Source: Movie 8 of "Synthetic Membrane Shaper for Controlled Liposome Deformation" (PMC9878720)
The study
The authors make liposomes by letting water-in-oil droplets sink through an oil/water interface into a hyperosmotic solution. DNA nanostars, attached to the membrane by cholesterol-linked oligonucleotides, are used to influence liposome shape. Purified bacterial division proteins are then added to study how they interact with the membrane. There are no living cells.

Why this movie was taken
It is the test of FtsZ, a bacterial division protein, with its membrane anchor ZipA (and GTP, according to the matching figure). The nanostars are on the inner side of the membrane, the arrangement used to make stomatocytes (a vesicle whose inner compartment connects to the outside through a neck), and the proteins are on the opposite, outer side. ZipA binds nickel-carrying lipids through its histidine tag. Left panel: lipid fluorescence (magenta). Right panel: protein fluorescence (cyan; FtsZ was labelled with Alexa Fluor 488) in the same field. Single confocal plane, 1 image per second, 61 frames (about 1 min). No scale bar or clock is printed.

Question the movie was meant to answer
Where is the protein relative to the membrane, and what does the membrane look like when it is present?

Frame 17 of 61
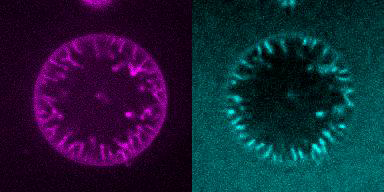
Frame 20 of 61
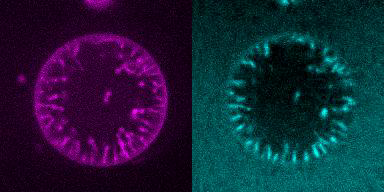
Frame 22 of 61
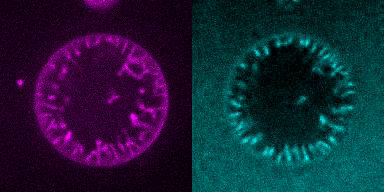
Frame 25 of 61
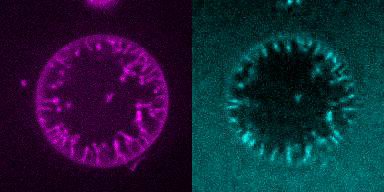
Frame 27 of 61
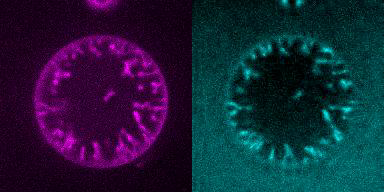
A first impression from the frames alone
Mid-lumen tubule turns and bends within a second but moves only a short way in 45 s. The tubule changes from spot to rod, V or sideways streak between neighbouring frames, yet its position shifts slowly, by what looks like only one or two of its own lengths toward the top of the liposome. A free rod that reorients this fast would be expected to wander several lengths in that time. It also keeps returning to the same focal region. A tether to a tube from the upper or lower cap, or a lumenal mesh (perhaps linked nanostars) that traps it, would fit. This weakens the detached, pinched-off reading. One trajectory cannot prove it.

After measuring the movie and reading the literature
Inner tubule turns no faster than it drifts
One small membrane tubule in the middle of a liposome stays near the same place, but it also turns slowly, so the amount it turns and travels gives no sign that it spins freely while being held; whether it is attached cannot be seen.

What could not be tested comes first. Whether the mid-lumen tubule is attached needs volume imaging or beads in the lumen; the movie has neither, and no second movie of this preparation exists. Everything below concerns one object in one liposome, securely followed for 21 frames.

The first reader argued that this tubule turns quickly but travels little, so it must be tethered or caged rather than pinched off. The tubule is real: it stands well above noise and appears in both lipid and protein channels. Its short travel is also real, about one to one and a half of its own lengths.

The fast turning is not there in the secure part. In frames 17-37 the axis typically changes by 19 degrees per second, and 20 of 20 steps are 45 degrees or less. From frame 21 it keeps one main direction for over ten seconds. V-shapes and an end-on spot made it look as if it tumbled. Simulated free rods turning this slowly travel about as far as this one did, whereas fast-turning rods would look clearly different. So the turning-versus-travel argument fails. In frames 48-61 the orientation does scramble while travel stays small, but the object is then almost round and its angle depends on the threshold; even there the travel is within what free rods give. Between frames 38 and 47 it fades and two spots appear, so it may not be the same object.

One result goes against a free rod. In the lipid channel successive steps tend to reverse, which free rods with the measured noise almost never reproduce (0-1%). The protein channel shows this only weakly, and bending or focus change could produce it. It is a hint of holding, on grounds different from the reader's.

Absolute speed points the same way, less firmly. With a scale of about 0.13 um per pixel estimated from Figure 5a and an assumed 2 mPa s lumen (composition), a free rod should move about eight times faster and rarely stay in focus. I therefore favour attachment out of the plane, at about even odds; a detached piece in a thicker lumen comes next. Both are inference.

The paper reports the tubule array and shows similar isolated blobs, but I found no analysis of this motion; Figure S19 is a simulation of a single neck. Lumenal nanotubes that explore the vesicle, and knots of tubes that move as one, are described in PMC11214096. As stated, the finding should score low.

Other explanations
1. Detached fragment in a thick lumen (about 30%). For: turning and travel slowed together, no MSD plateau. Against: step reversal in the lipid channel; a free 12-px rod in an assumed 2 mPa s fluid should move about 2.5-20 times faster and rarely stay in focus (P at most 0.002), with scale estimated by eye (0.1-0.2 um/px) from Fig. 5a.
2. The first reader's argument, turning too fast for its travel, hence tethered (about 10% as stated). Against: slow turning in 17-37 and matched travel. For: scrambled orientation with little travel in 48-61, but angles are poor there. Its own refuters, free-rod translation and joined tracks, both came up.
3. Tether shown by step reversal instead of by turning (open, overlaps the favoured guess). For: lipid autocorrelation, P = 0.0003 against pure Brownian motion. Against: weak in protein; P = 0.15 if centroid noise is 1.7 px.
4. Nanostar mesh (about 5%). For: 2 uM nanostars inside. Against: no plateau; no nanostar image.
5. Several objects joined: likely for frames 38-47; does not affect 17-37.

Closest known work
PMC11214096 (opened), nearest: lumenal nanotubes fluctuate and explore the vesicle interior, their orifices diffuse along the contact line on the mother membrane, and knotted 'aster' or 'bundle' tubes move as one structure. Same: mobile inward tubes and clusters. Differs: polymer-filled vesicles, no FtsZ.
PMC8564416 (opened): fluctuating, possibly branched lumenal tube network connected to the outer membrane. Differs: cell-derived vesicles.
PMC6081385 (opened): inward tubes after deflation; no protein.
PMC8175707 (opened): FtsZ with ZipA outside vesicles makes inward cones; no lumenal tubule tracked.
PMC9878720 (source, opened): the tube array.
Left as new: only one track of turning and travel for an FtsZ:ZipA tubule, with no unexpected result.

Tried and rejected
First segmentation without a lumen mask merged with background; replaced by a check. First rod simulation assumed 1.6 px and 12 deg noise, larger than measured; repeated with measured noise, which brought out the step reversal as a counter-result. Detrended plateau as tether evidence: Brownian tracks give the same. Rim steps as a strict control: weakened by the linking gate (median only 5.2 px even at 20 s lag). Free outside particles: too few frames (steps 5-9.5 px). Whole-liposome in-plane rotation: none found (peak at 0 deg). Cannot be run: volume imaging, inert beads in the lumen, a second FtsZ stomatocyte movie.

